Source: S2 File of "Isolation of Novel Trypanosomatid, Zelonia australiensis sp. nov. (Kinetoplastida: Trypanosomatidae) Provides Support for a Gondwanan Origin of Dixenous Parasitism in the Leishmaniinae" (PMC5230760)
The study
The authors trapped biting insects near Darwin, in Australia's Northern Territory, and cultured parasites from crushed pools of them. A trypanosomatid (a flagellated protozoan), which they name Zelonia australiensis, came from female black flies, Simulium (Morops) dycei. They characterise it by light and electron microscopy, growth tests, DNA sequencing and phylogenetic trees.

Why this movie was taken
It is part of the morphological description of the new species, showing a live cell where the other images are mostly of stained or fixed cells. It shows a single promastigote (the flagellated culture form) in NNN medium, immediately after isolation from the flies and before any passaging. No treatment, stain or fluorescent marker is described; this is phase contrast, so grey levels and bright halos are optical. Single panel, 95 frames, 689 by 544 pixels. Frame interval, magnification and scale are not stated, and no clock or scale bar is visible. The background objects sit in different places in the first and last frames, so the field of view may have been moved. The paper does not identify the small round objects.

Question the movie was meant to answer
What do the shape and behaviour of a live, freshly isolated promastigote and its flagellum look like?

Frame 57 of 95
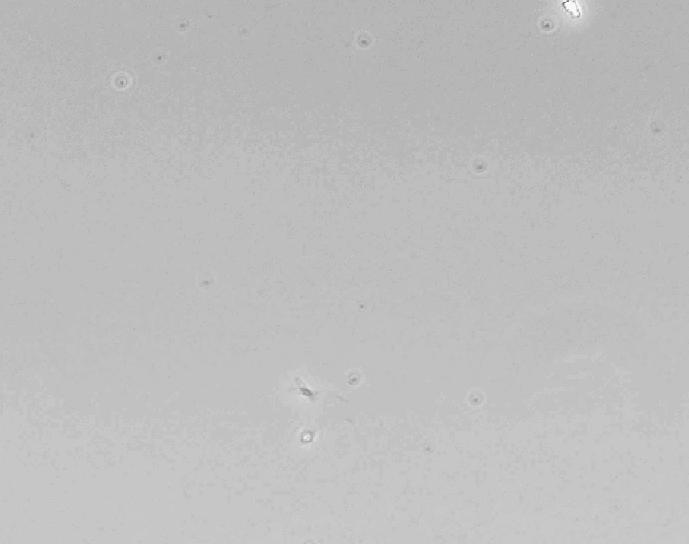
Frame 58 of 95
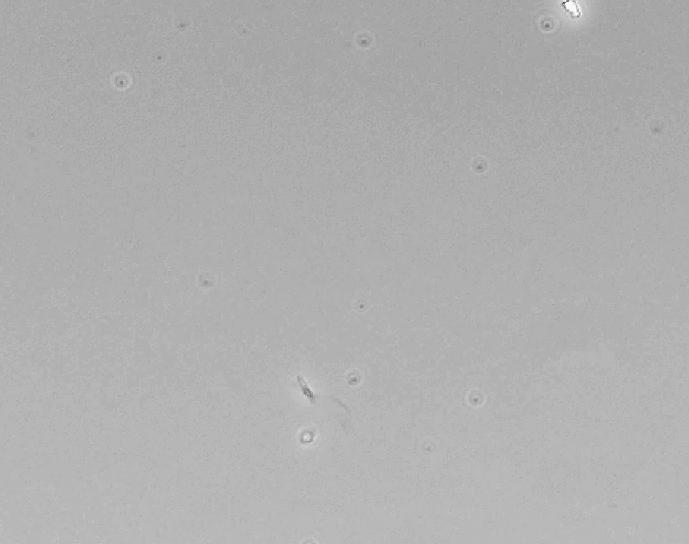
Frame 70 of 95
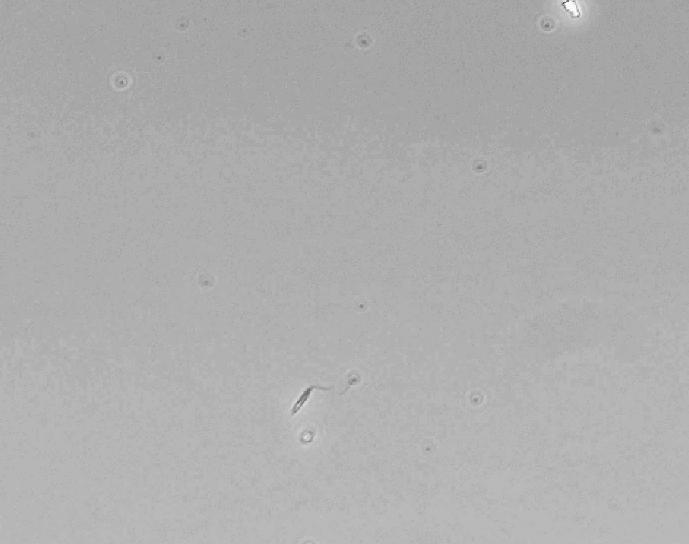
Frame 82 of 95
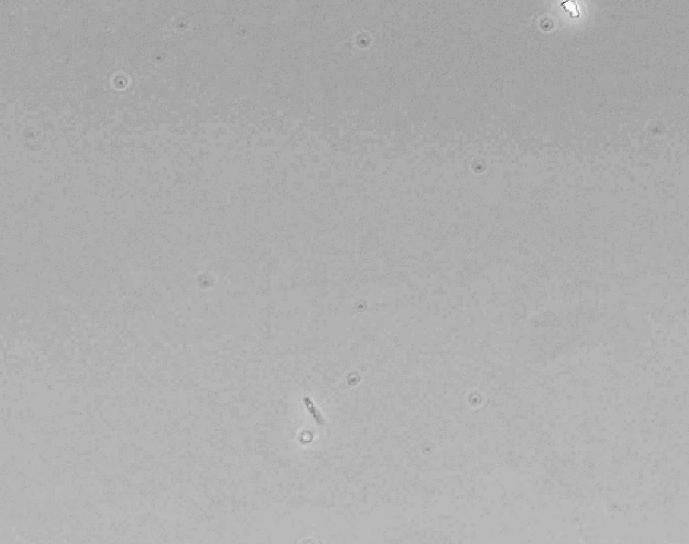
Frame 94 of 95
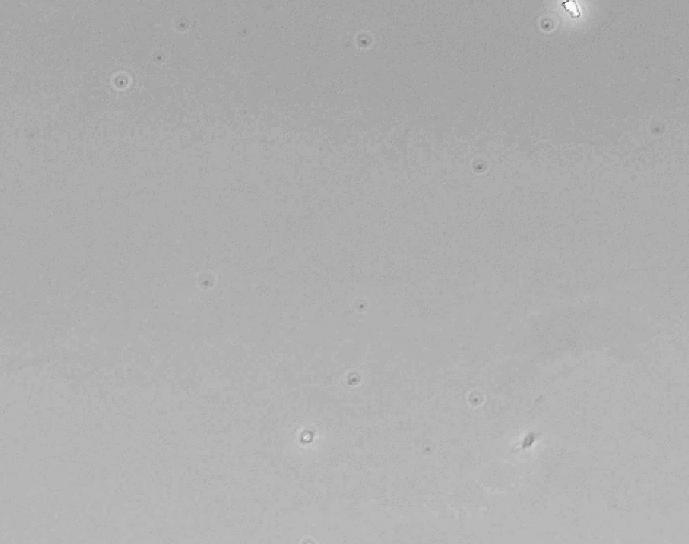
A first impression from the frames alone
The fixed point loosens, then the other end appears to become the pivot before departure. Seen in frames: at frames 65 to 76 the anterior end leaves its earlier spot by up to about 0.4 body lengths. At frames 81 to 86 the sharp end, identified in the notes as posterior, moves little while the hazy end sweeps sideways, and it lies close to where the anterior end had been held. The cell leaves soon after. Inference: release may occur in two steps, first at the front, then with the posterior lightly held while the anterior lifts off the focal plane. Passing of both ends through the same spot may point to a sticky site on the glass, or may be coincidence.

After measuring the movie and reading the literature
Parasite loosens at front, turns, then leaves
In the one cell filmed, the parasite swings about its front end beside one spot, then turns about its middle, then creeps forward with its rear end near that spot before swimming off; whether the rear end is ever held is not shown.

The key test of the claim came out against it. If the rear end were held in frames 80-86, the body point without sideways motion should lie near the rear. It lies at 0.68-0.71 of the body length from the front, while simulated rear-held cells give 0.85-1.17 and mid-body pivots give 0.47-0.68. A blocked-glass control, more cells and direct imaging of contact cannot be had from this material. Everything below rests on 1 of 1 cell and 1 of 1 departure.

What is seen: one live promastigote stays beside a small round object for 86 of 95 frames. For the first 54 frames it swings about its front; the steadiest point is about a fifth of the way back, with 2-3 px of scatter on a 30-34 px body. From about frame 60 this loosens. In frames 65-79 the body turns about its own centre with no net forward progress, 6 of 14 steps being forward, while its centre stays within 12 px of the old spot. From frame 80 the rear lies near that spot, the front is out of focus, and 6 of 6 steps are forward at about 1.5 px per frame. At frame 87 it leaves at 17-50 px per frame.

The first reader was right about polarity and the loosening: the flagellum is followed through the turn and the hazy end leads at departure. The change of pivot to the rear is only partly confirmed. A mid-body stage comes between, and the rear drifts about 6 px while the front moves about 15 px.

My preferred reading, at about 45%, is that the front hold fails first, the cell turns nearly freely, as Leishmania can by an asymmetric beat, then moves forward and swims off. A half-length advance brings the rear to the old spot without any second attachment. A single slipping hold remains possible: the body axis points near the spot in frames 80-86 and focus shifts rearwards, and the slow creep before departure needs explaining. Adhesion and mechanism are untested in either case. The field also jolts by 2 px at frame 80 and again at 83-84, so a knock may have helped.

The source paper mentions only whip-like flagellar movement; Figs 3 and 4 and the supplements add nothing on this. The nearest paper opened, on Crithidia, already shows holding by the front end and occasional departure. What remains new is the order of pivots in one cell.

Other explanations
1) One weak hold slipping from front to rear as the cell pulls forward; about 30%. For: F lies progressively further back, the axis passes near F in 80-86, sharpness shifts rearwards, and 6 of 6 steps in 80-86 are forward. Against: no forward advance in 65-79 (6 of 14 steps), a small reversal of F, and rear-pin synthetics do not match.

2) Two-step release with the posterior lightly held (the first reader); about 10%. For: in 81-86 the posterior moves less than the front. Against: a mid-body stage intervenes, the posterior drifts 6 px, and the sideways-still point is 0.68-0.71, not near 1.

3) Mechanical disturbance; about 10% as the main cause, possible as a trigger. The whole field jumps about 2 px at frame 80 and again at 83-84 (four debris objects; round body), just at the last change; the 110-px stage move at 54-55 and an illumination step at 57-58 precede the loosening. Against: larger stage moves at 23-25, 39 and 48 freed nothing, and the shift was subtracted.

4) Artefact of polarity, mask or foreshortening; about 5%. Against: polarity visible, 5 of 5 segmentations agree. But 80-86 has an out-of-focus front and only 7 frames.

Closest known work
Nearest: PMC11520290 (opened). Crithidia fasciculata first adheres by its anterior end near the flagellar pocket, and one cell of an attached pair can detach and swim away. Same: front-end hold, departure. Differs: no mid-body or rear stage before departure in the passages read. What is left as new is only the sequence front pivot, mid-body turning, rear near the spot, in one cell, with rear hold unproven.

PMC10195081 (opened): early Leishmania adhesion to glass is reversible (stages 1-3); membrane streamers leave the flagellum and the posterior end. Same: reversible hold on glass. Differs: minutes to hours, no pivot change in the passages read.

PMC7595685 (opened): the asymmetric base-to-tip beat rotates the cell; fits the mid-body turning.

PMC6333917 (opened): simulated promastigotes collide with or deflect from walls; no slipping hold in the passages read.

PMC3406075 (not opened, abstract): malaria sporozoite adhesins move rearwards and disengage in gliding; unrelated motor.

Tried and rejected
- My first version preferred a slipping hold (55%); lowered after the sideways-motion test.
- A pinned rear end in 80-86: measured 0.68-0.71 against 0.85-1.17 for synthetic rear pins. The same method pulls a synthetic front pin to 0.13, so it is biased towards the middle, and 7 frames is few.
- First end-tracker included the flagellum; replaced.
- Reversed polarity: rejected.
- Smooth ramp: fits worse than three plateaus.
- Contact at F in 65-79: axis test at chance.
- Bright round body as anchor: F is about a body length away; no evidence of contact.
- Cannot be run here: direct imaging of contact, a blocked-glass control, other cells, beat direction (flagellum undersampled).
- A script returned no output, rerun as; one debris template failed.

